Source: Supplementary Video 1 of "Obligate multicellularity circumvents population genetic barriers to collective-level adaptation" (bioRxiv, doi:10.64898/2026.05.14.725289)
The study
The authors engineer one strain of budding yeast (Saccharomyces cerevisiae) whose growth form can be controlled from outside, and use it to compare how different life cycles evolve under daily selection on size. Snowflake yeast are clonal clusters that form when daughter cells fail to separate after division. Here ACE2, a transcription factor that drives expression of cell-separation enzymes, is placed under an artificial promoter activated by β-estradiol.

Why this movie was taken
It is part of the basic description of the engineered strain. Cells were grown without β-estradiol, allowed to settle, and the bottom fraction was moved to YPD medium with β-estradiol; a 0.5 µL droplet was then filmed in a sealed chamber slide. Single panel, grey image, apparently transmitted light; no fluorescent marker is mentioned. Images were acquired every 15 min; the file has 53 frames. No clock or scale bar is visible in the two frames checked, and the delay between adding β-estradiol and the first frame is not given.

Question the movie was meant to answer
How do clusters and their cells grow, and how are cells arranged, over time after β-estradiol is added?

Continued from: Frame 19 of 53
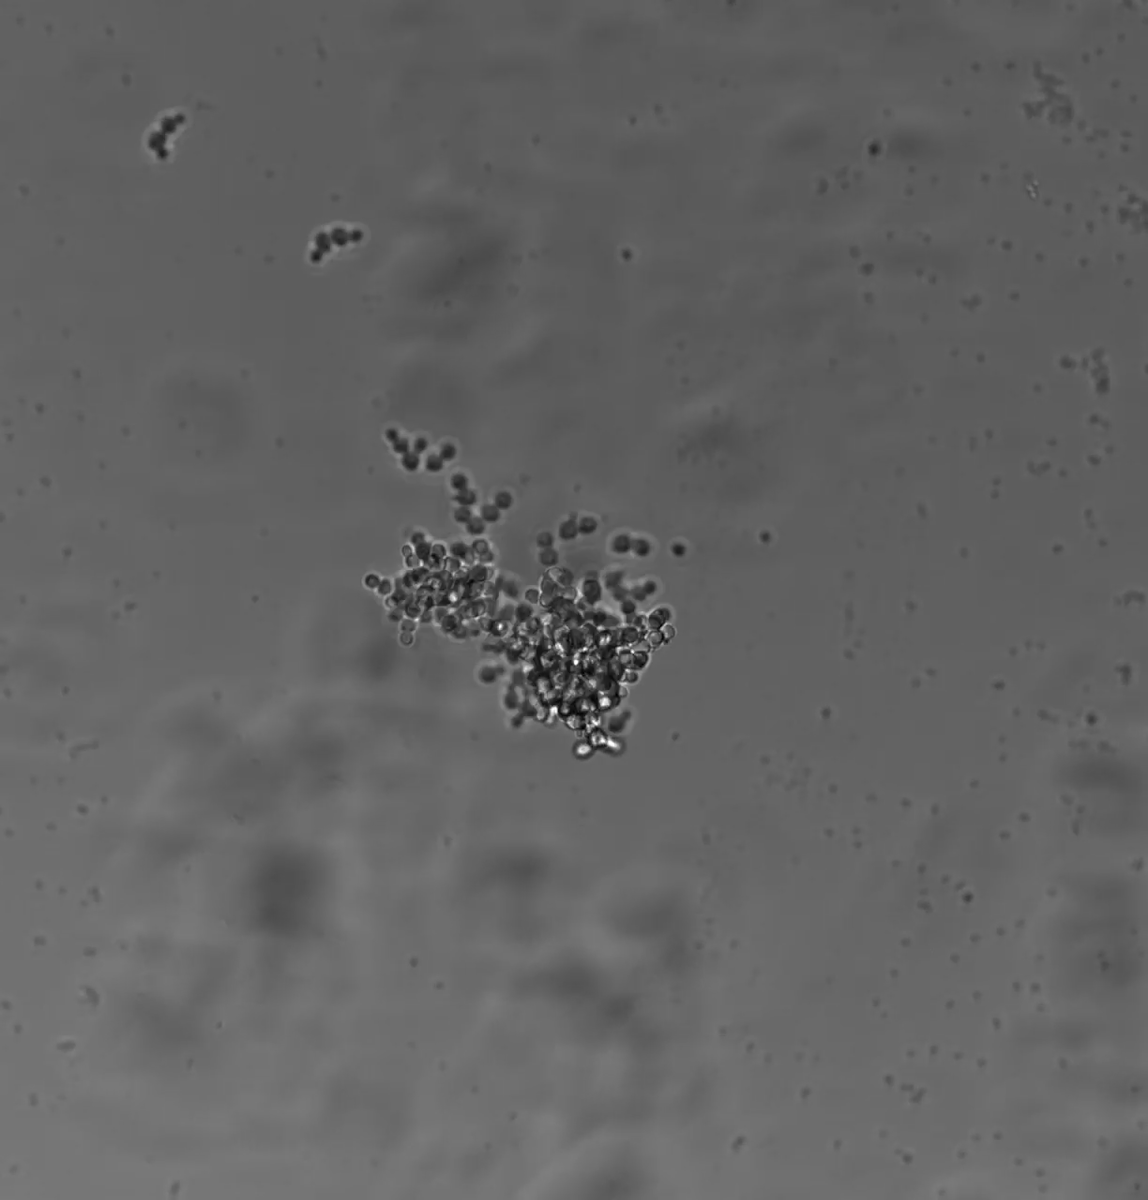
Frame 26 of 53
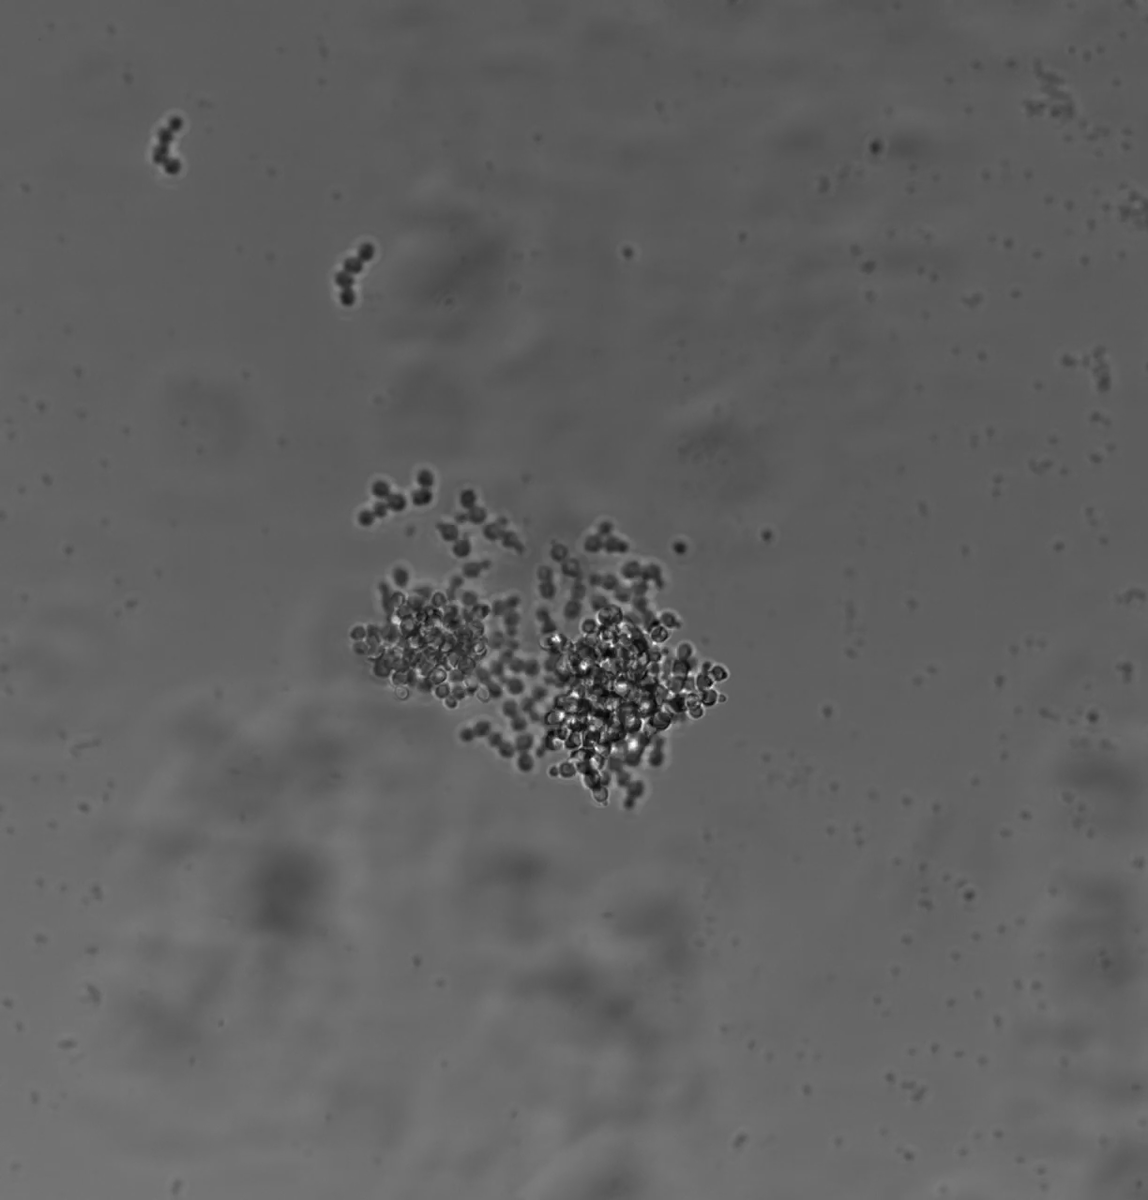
The old cluster is breaking up along its branches: its two main lobes have moved apart, and many loosely arranged pairs and short chains now fill the space that the narrow bridge occupied. These groups share the focal look of the settled free pairs, so they have probably dropped beneath the lobes, although hidden links could persist. The shedding is gradual, spreading from the upper margin into the cleft and then the underside. The pair that came to rest against the nearest free chain stands clear of it again by the end. The two had met from separate places, so this parting is not evidence of a cut link.

Both lobes remain densely packed, so separation is partial. If Ace2 were promptly freeing new daughters, that shed pair should have split once its bud was full-grown, but its two cells stay together, as do those of the free chains. The links that fail lie between pairs, which selective cutting or growth-driven fracture could both produce.

The two distant chains stay joined at four cells each; their buds have filled out to near-full size, but no new ones are visible. About 3 h without another round of budding means division here is much slower than the 90 minutes I quoted, perhaps from lag or cool, sealed conditions.

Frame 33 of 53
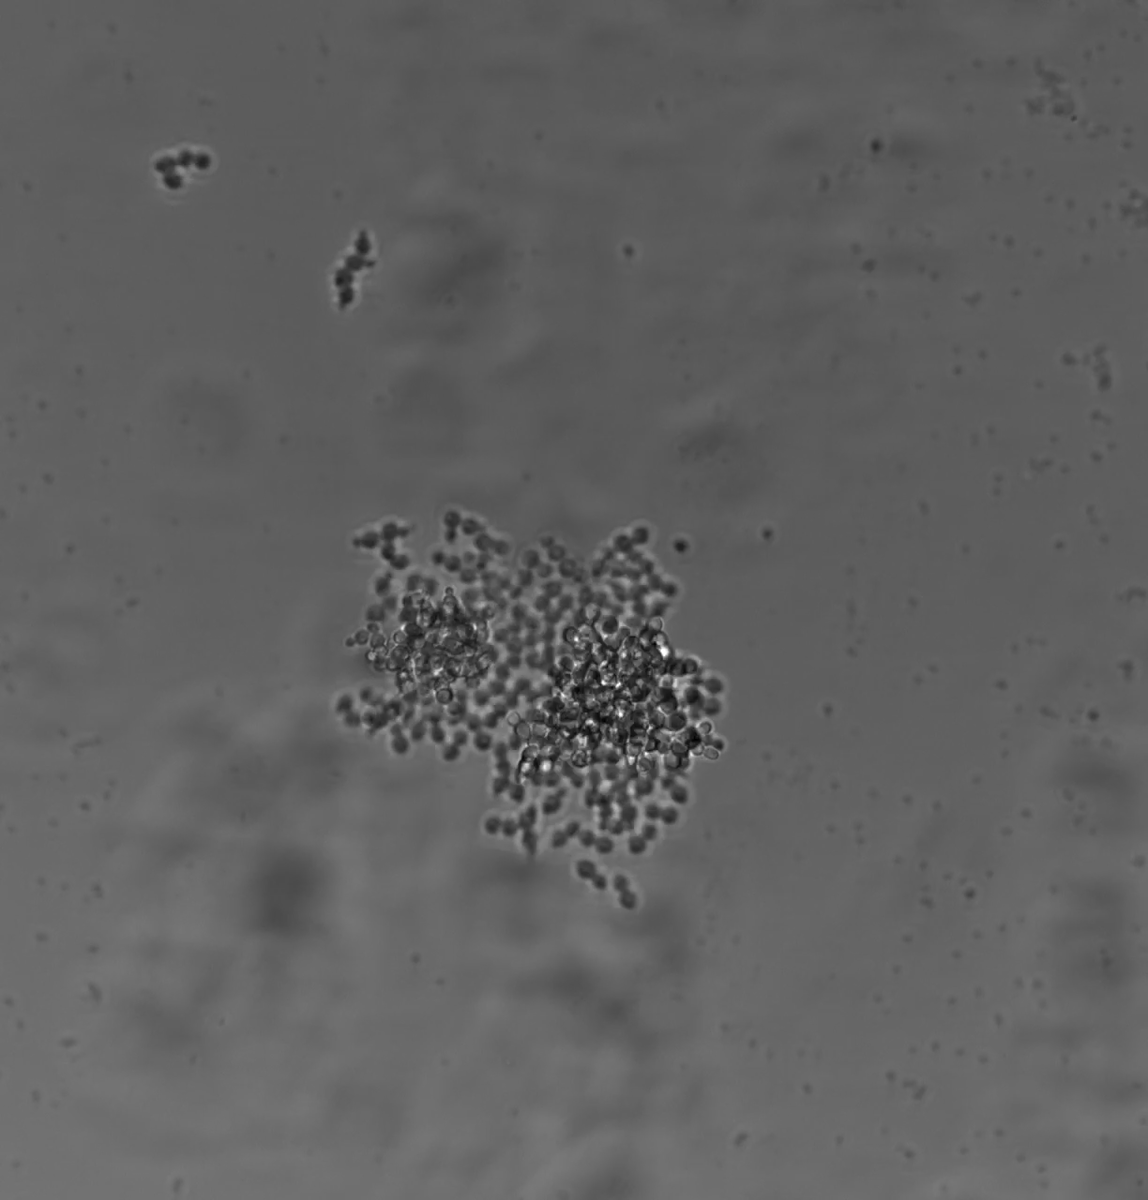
The cluster is now feeding a spreading layer of loosely packed cells, through shedding from the lobes, budding within the layer, or probably both. First the space between the lobes fills with pairs and short chains; then, mostly in the second half of the interval, the layer extends beneath both lobes. The lobes move no farther apart, and both keep dense, piled-up cores, so a legacy of older links probably still holds there.

Below the main lobe, two budded pairs now lie clear of the layer and turn relative to each other while each stays two-celled and its bud enlarges. Above the smaller lobe, the first shed pair buds again and becomes a group of about four without splitting. Separation between pairs fits release of budding cells from the cluster, but that group shows that a finished bud need not come free before its family buds again. Incomplete Ace2 action or fracture at a few strained junctions could both explain this.

The two distant chains have not fragmented. The nearer one carries small new buds, roughly 4.3 h after its previous round, so growth continues, slowly, while its older links persist.

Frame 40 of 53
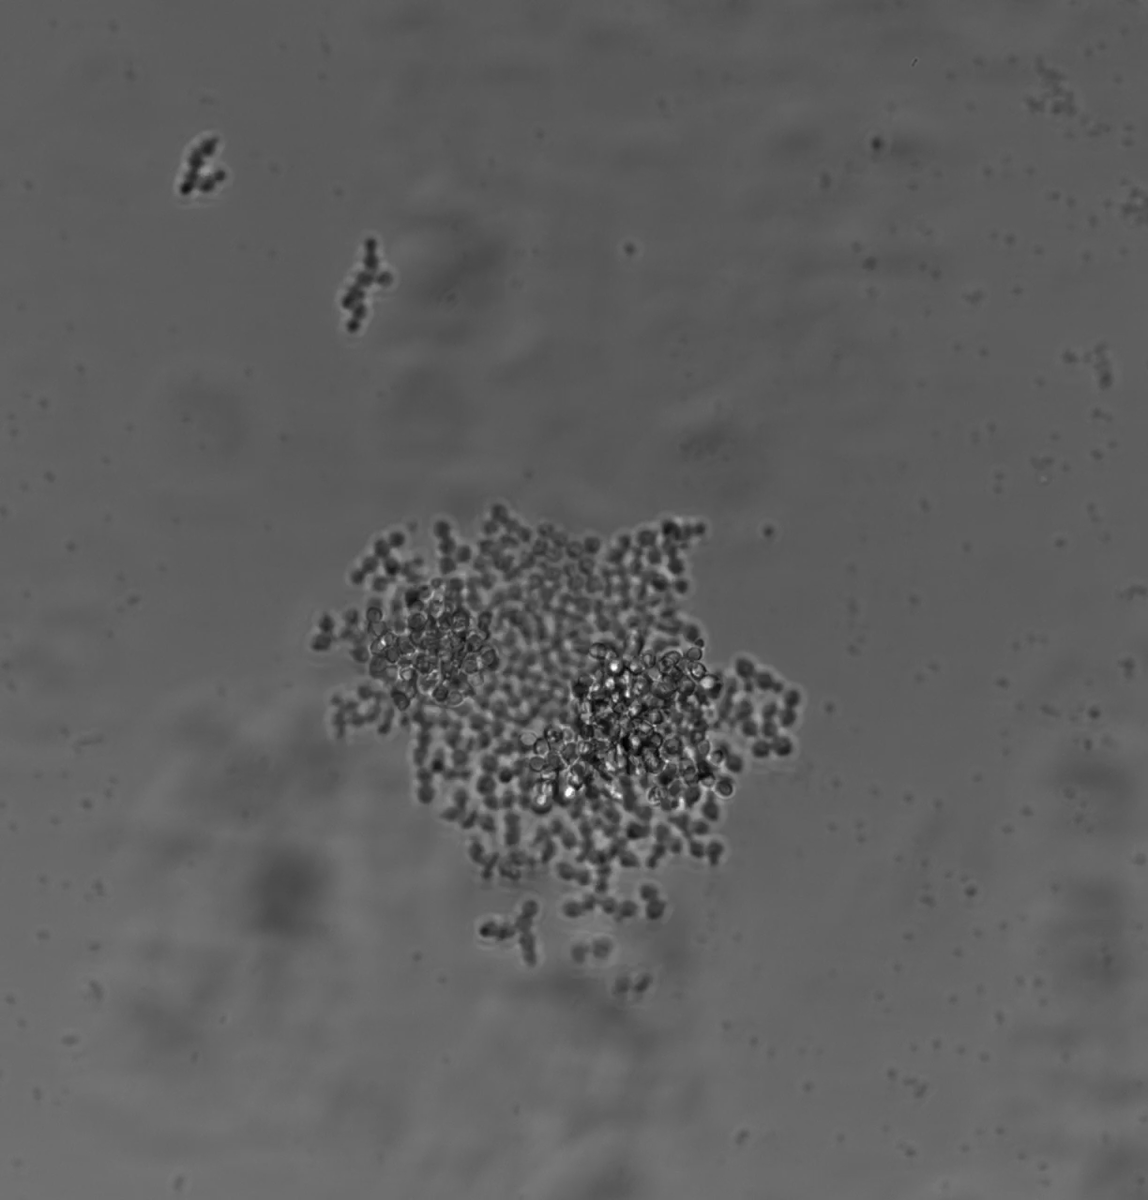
Growth and release now turn the broken cluster into a wide sheet, with cells filling the area between the lobes and the margin advancing on most sides, including a fan of chains beyond the main lobe. The joint footprint of cores and sheet grows by roughly two-fifths in 1.75 h. Probably, budding cells push their neighbours outward along the chamber floor. Both lobes keep piled-up cores, so many older links there may still hold.

Release is clearest beneath the main lobe: the two pairs drift apart from each other while each stays two-celled, and a branched group leaves the sheet midway through the interval, nearly keeping its shape as it goes. Some junctions fail while others in the same family persist.

The distant chains complicate the Ace2 reading. Their buds have filled out to make about seven to eight cells in each, yet neither has fragmented, and the farther one swings upright largely as a unit. The links they keep include ones made by buds that grew during filming, so Ace2-driven cutting must be slow, weak or variable in these families. Growth-driven fracture in the crowded cluster therefore remains at least as plausible a cause of the release seen there.

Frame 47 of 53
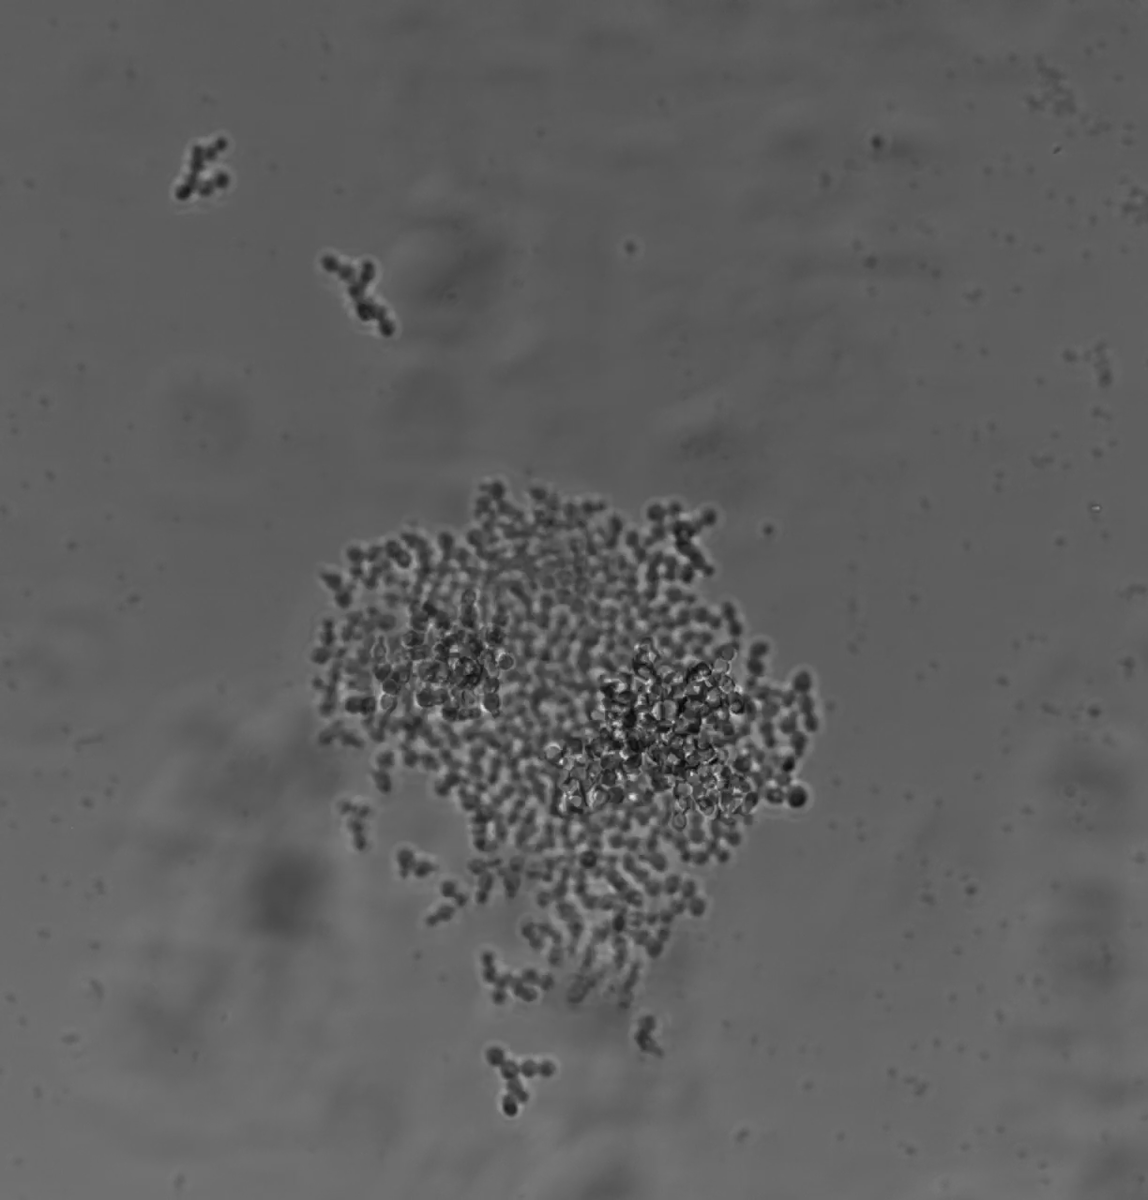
The sheet is now losing cells piecemeal from its underside, as small multicellular groups. Below the smaller lobe, a pair comes clear first, and by the end several pairs and short chains lie across open gaps from the margin. Meanwhile a tongue of cells pushes out beneath the main lobe, its leading chains blurred, probably because they stand upright or move. Both piled-up cores keep roughly their size while the surrounding sheet widens, so much of the gain is in the loose layer, by budding there, shedding from the cores, or both.

The detached branched group moves well beyond the sheet yet keeps its forked form. Crowding cannot push a piece once it is free, so a slope or local flow probably carries it; the distant chains show no matching drift.

Those distant chains turn and open but still do not split, with little clear gain in cells. Release therefore remains selective: groups separate while many internal links hold, which fits incomplete Ace2-driven cutting, fracture, or both.

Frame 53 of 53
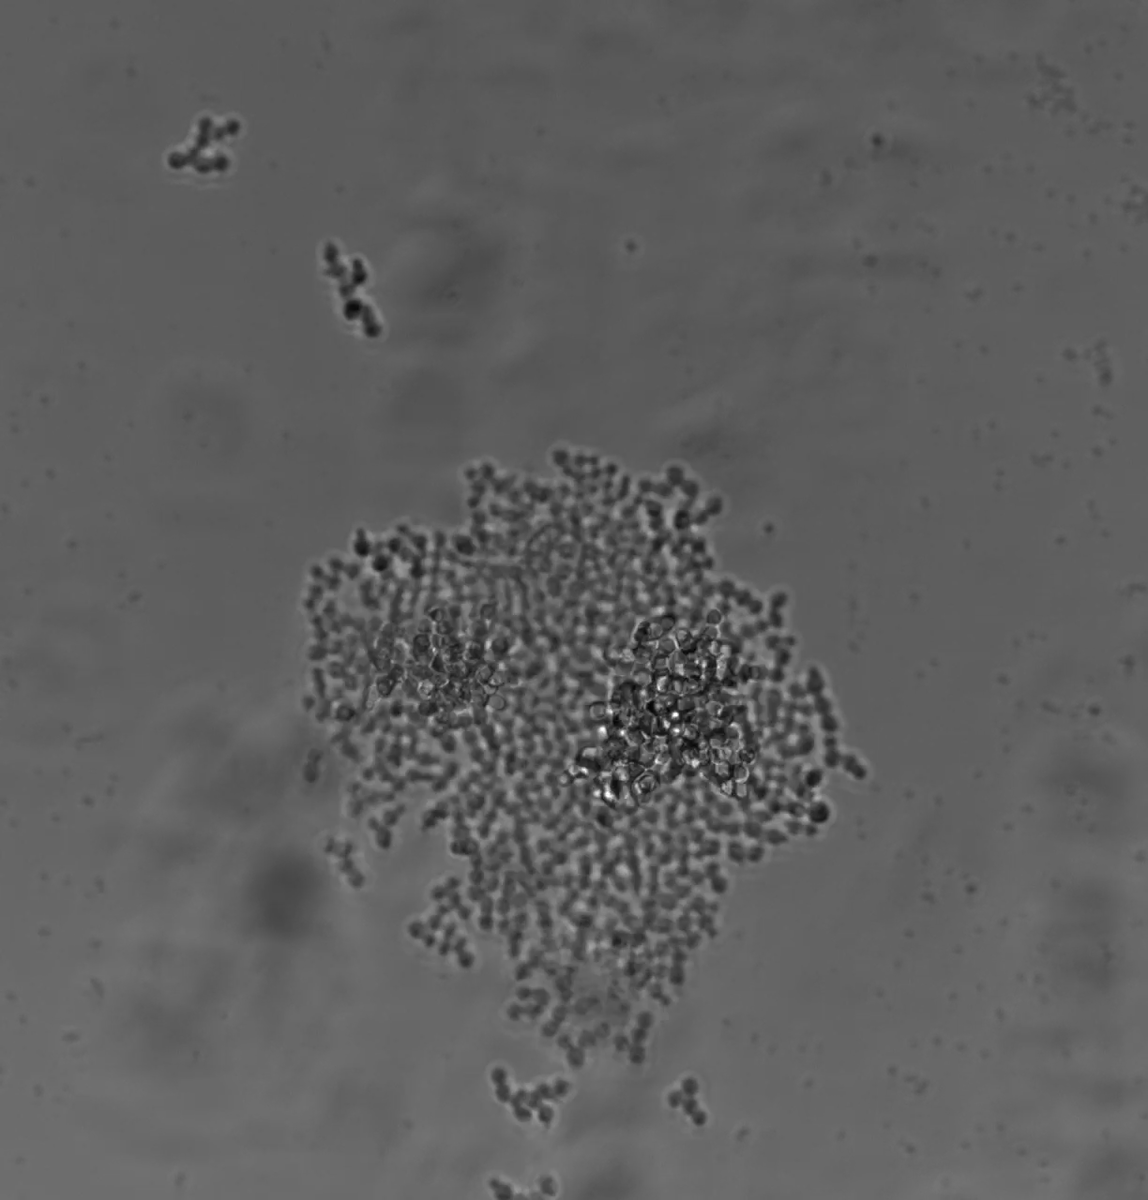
The lineage ends, after 13 hours, as a wide sheet of pairs and short chains around two surviving cores, so separation is extensive but incomplete. The tongue beneath the main lobe fills in and advances, and its blurred leading chains come into focus at the edge, supporting the idea that they had been upright or moving. Both cores keep nearly the same footprint through this interval while the sheet widens around them, so older links probably persist in both, and budding in the layer may supply much of the spread.

Pieces still leave as families: the forked group drifts almost out of view, and a second chain follows it clear of the sheet without breaking up. Release is not always lasting dispersal, since some of the groups shed below the smaller lobe again abut the advancing margin.

The two distant chains turn but remain unsplit, and the nearer one shows small new bumps, probably its third round of buds. No link has visibly failed in these isolated families, whereas release keeps occurring around the crowded cluster. Partial Ace2-driven cutting and fracture of strained links both remain possible, and without an uninduced control this movie cannot separate them.

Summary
Yeast mothers and daughters stay joined until Ace2-driven enzymes digest the septum; without Ace2, divisions build branched clonal clusters. Here β-estradiol should restore ACE2, but growth and separation had to act on a cluster already built. For the first 1.5 h the cluster stayed essentially whole, while small buds appeared at its edge and one budding cell there began to turn independently. By 2.75 h a cleft opened between two lobes, and by 4.5 h two-celled units and short chains lay across gaps from the main body. The lobes moved apart by 6.25 h. Budding and shedding then filled the space between and around them, making a broad, loosely packed sheet by 9.75 h, which kept widening until 13 h. Two piled-up cores survived with little change in footprint, and released pieces left as budded pairs or larger groups. All three pairs free at the start became four-celled chains without splitting; the two that stayed isolated reached about eight cells each, still whole. The failing links lay between groups around the crowded cluster, while buds seen growing in traceable families stayed attached. Partial Ace2-driven cutting and fracture of strained links are both possible; the movie shows neither directly.

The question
Partly answered. Arrangement is clear: a compact branched cluster (frames 1 and 7) sheds small groups (frame 19), then becomes a sheet of pairs and short chains around two cores (frames 40 and 53). Growth is by budding, plainest in the isolated pairs: buds appear on both partners around 3 h, a second round begins around 7.5 h, and the nearer chain starts a third near 12 h, so a round takes a little over 4 h. The footprint of cluster plus sheet roughly doubles every 3.5 h between 2.75 and 9.75 h, so budding could supply much of the spread, but overlap and focus prevent a cell count. The movie does not show complete conversion to single cells, nor whether old septa are cut or broken. Without an uninduced control, or the time of induction, it cannot attribute separation to Ace2; snowflake clusters lacking Ace2 also fragment under internal tension (PMC4309424).

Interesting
First, the isolated chains stay joined while the cluster sheds groups, and a shed pair also kept its full-grown bud and budded again without splitting. Separation may depend on crowding, or Ace2 activity may be weak or vary between lineages. I am confident they do not split, unsure why. Filming isolated pairs and clusters with and without β-estradiol, with an Ace2-target reporter, would distinguish these.

Second, the cores persist as the sheet grows, and their cells look more angular by frame 53. Old septa may resist late enzyme expression, while packing presses cells together. Persistence is sure; deformation is doubtful, since overlapping outlines can look angular. Confocal stacks with pulse-labelled old walls, followed by added chitinase, would test both ideas.

Third, the distant pairs gain only about two doublings in 13 h, far slower than typical in rich medium. Sealed-chamber oxygen or temperature, lag, or a cost of induction could explain this. I am fairly confident of slow growth, less of its cause. Counts in perfused and sealed chambers, with and without inducer, would test it.

